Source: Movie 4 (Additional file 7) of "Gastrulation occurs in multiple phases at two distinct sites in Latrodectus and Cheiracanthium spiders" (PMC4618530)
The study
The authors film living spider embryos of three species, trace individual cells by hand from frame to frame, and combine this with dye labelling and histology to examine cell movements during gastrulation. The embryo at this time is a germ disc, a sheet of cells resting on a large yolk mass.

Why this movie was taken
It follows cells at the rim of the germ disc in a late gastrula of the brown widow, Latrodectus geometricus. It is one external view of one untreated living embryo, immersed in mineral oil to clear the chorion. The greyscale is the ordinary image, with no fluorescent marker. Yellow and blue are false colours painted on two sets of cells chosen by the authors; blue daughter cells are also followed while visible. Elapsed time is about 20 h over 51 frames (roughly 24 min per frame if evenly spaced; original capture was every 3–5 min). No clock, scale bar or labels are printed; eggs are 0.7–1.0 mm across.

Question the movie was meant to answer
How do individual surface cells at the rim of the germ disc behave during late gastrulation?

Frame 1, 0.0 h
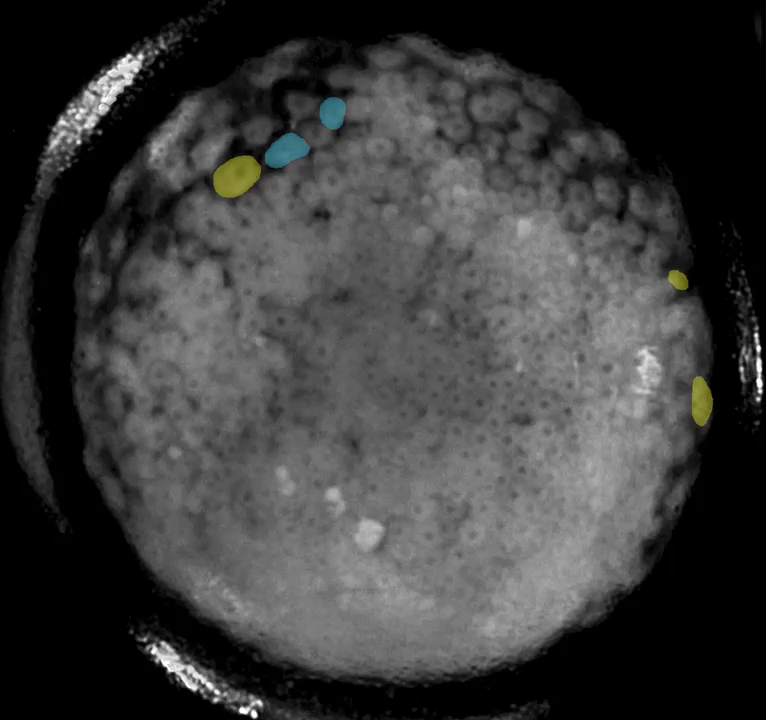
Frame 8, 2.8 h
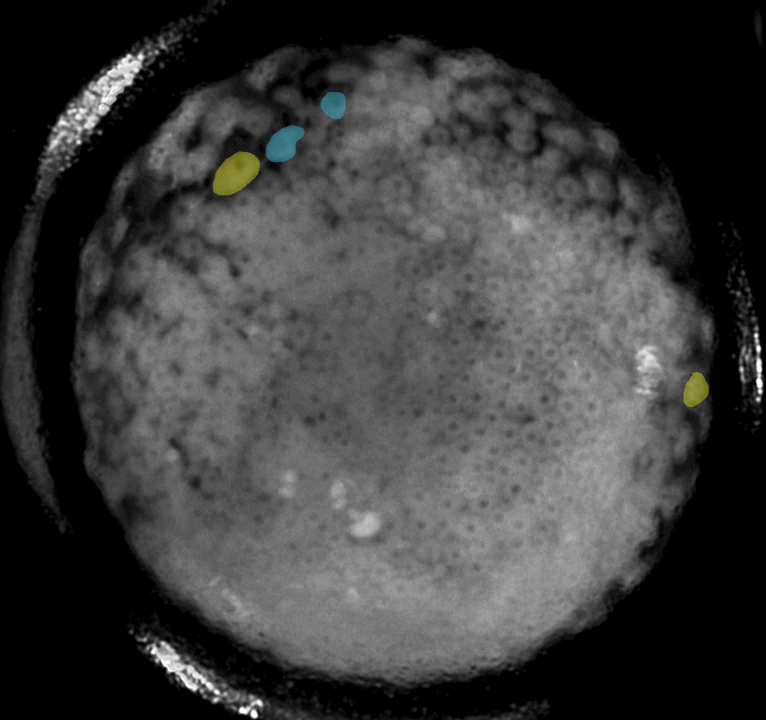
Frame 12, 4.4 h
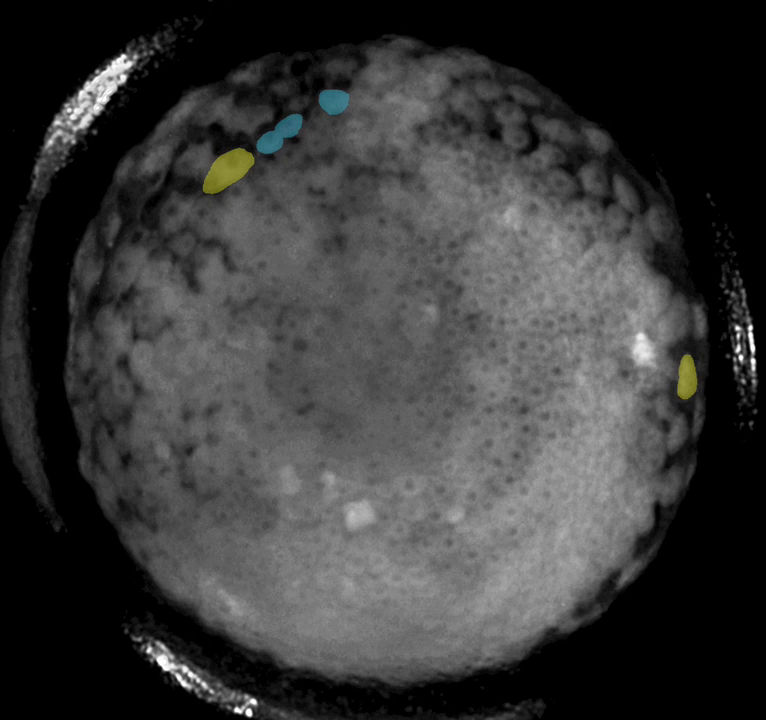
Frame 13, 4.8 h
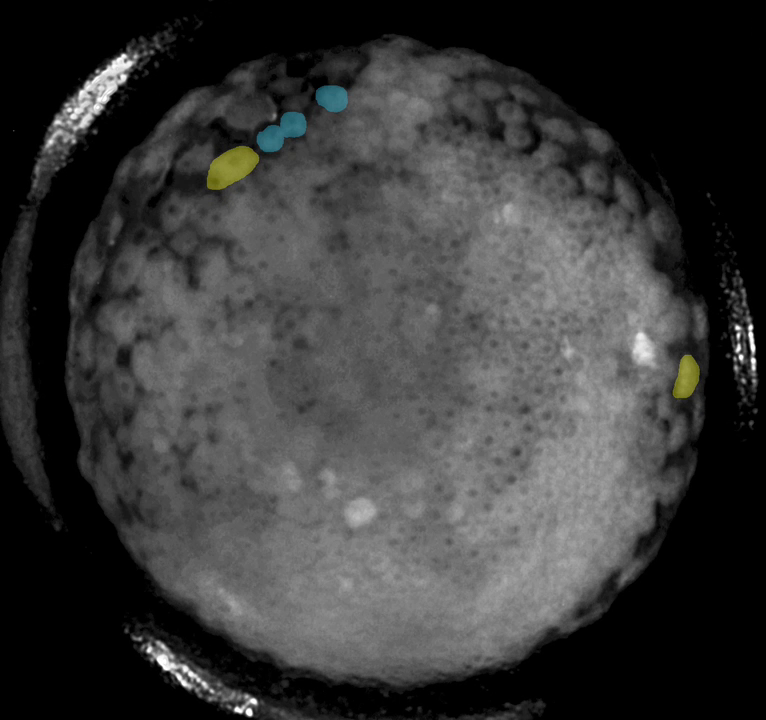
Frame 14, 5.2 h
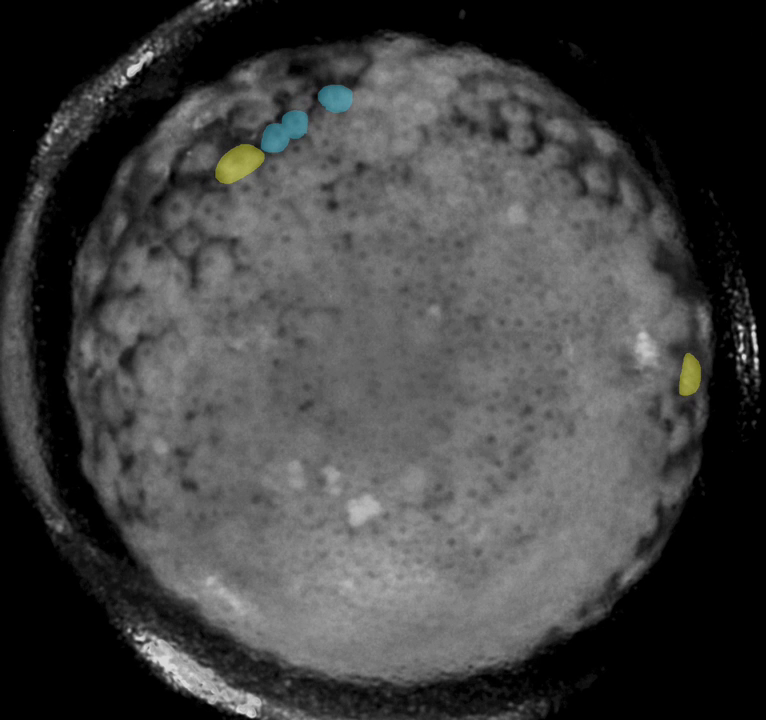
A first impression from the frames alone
Pale landmarks in the disc move relative to each other, so the disc or the material beneath it deforms. Seen: the clump moves toward the disc centre by about a sixth of the embryo's diameter over the movie. The small pale dot near the centre, traceable in most frames from about 2.8 h, hardly moves. Their apparent separation falls by about a third. A rigid roll of the egg should move a central surface mark at least as much as an off-centre one, so rolling alone does not explain this. Inference: the sheet on that side may converge toward the centre, or the two marks may lie at different depths, with sheet and yolk sliding past each other. The notes describe whole-embryo drift but not this internal movement, which would change how the tracked row's apparent yolkward shift is read.

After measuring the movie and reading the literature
A pale clump slides past spider embryo cells
In one living spider embryo, two pale marks draw together by 38% over about 20 hours; egg rolling does not explain it, the surface cells stream apart as the embryo takes shape, and the larger mark moves about twice as far as the cells around it.

Not tested, and needed for the strongest reading: how deep the marks lie, what they are, and whether a second embryo does the same. All that follows is one embryo.

Late in spider gastrulation the germ disc, a sheet of cells on yolk, opens on one side (the dorsal field) as its cells stream away to build the germ band. The first reader saw a pale clump close on a small dot and argued that egg rolling could not do this.

That is confirmed. The clump moves about 110 px, 0.17 of the diameter, the dot about 20 px. Their separation falls from 224 to 139 px, 42 to 25 degrees on the sphere, while the outline stays steady.

I then measured the cells: 19,428 two-way matched nuclear steps. The sheet deforms; on the left and upper left, where Fig. 6 marks the dorsal field, cells part up and down. This is expected: the paper gives such movement as the standard model, and it is described in Cupiennius and Parasteatoda.

But sheet deformation does not account for the closing marks. It would supply only about 11 of the 85 px. The clump slips 62 px against the surrounding nuclei. I ran the same measurement on 57 ordinary patches of the sheet: none slips as much (0 of 57, maximum 39). The dot slips 39 px the other way, matched by 1 of 57, so borderline. The three other pale marks are not distinguishable from the sheet (8, 14 and 30 of 57). The clump result holds at longer time steps, but the slip is small in the first third of the film. I therefore claim slip for one clump, not for a layer.

The first reader's second option, sheet and material sliding past each other, is thus favoured over convergence of the sheet. That the clump is deep is inference: the paper's sections show deep cells and yolk beneath the sheet, but no nuclei are seen crossing the clump and loose debris above it is not excluded.

Differing motion of deep and surface cells has been described in other spiders. What remains new is a measured value for one clump in L. mactans. The film itself is mislabelled: Fig. 6 shows it as L. mactans, and captions are shifted by one file. No other movie offers a test of repeat. Focus series in a second embryo, or the original 3-5 min frames, would settle depth and slip.

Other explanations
Rigid roll or drift: the outline is steady, great-circle separation falls, nuclear flow is non-rigid. Some roll may be mixed in. Under 0.05 as the whole cause.
Marks ride on a converging sheet: sheet motion explains about 11 of 85 px, and 0 of 57 sheet patches slip like the clump. For it: three of five marks do not differ from the sheet, and nuclei within 40 px of the marks could not be used. About 0.15.
Loose debris above the cells: hides nuclei and changes outline; Fig. 4 notes debris stuck to the outside of another, fixed embryo. Not excluded, about 0.25.
Dot is a fixed highlight: it moves 20 px and changes shape, but the right-hand reflection also shifts (-4,-16). About 0.15.
Deep ball turning as one piece: clump and dot slip in opposite directions, which does not fit; but the dot result is borderline, so about 0.15.

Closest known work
Nearest: PMC3141654 (opened), Cupiennius salei staging. Same: the dorsal field forms as cells migrate laterally; it also cites Zygiella time-lapse in which cells under the ectoderm spread from the blastopore while ectodermal cells move towards it, so surface and deep layers moving differently is already described. Differs: earlier step, other species, no measured slip and no pale marks in the passages read.
PMC4618530 (source, opened): same film and same general sheet movement.
PMC9574639 (opened): Parasteatoda dorsal field and convergent extension; yolk in irregular clods.
PMC7082966 (opened): germ band forms by directional collective movement.
PMC5574703, PMC7128006: found, not opened.
Left as new: a measured slip of one clump against the sheet in L. mactans during dorsal field opening.

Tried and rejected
First clump search hit the edge of its box. Whole-pixel flow replaced by sub-pixel matching. Rigid-fit terms are degenerate (91 px against -20 degrees), so not interpreted. Held-out-nuclei null (103 tracks, median 17 frames, maximum 1.24 px/frame) was short and its 12 main-mark windows overlap; 9 of 12 clearly exceeded it, but 3 did not (0.48, 0.91, about 1.24), and the dot passed its 95% level in only 4 of 12. It is replaced by the full-film null. MOESM6 cluster centroid hardly moved (y 660 to 658), but the search box was fixed and other bright texture lay inside it; by eye the cluster rises, so neither is used.

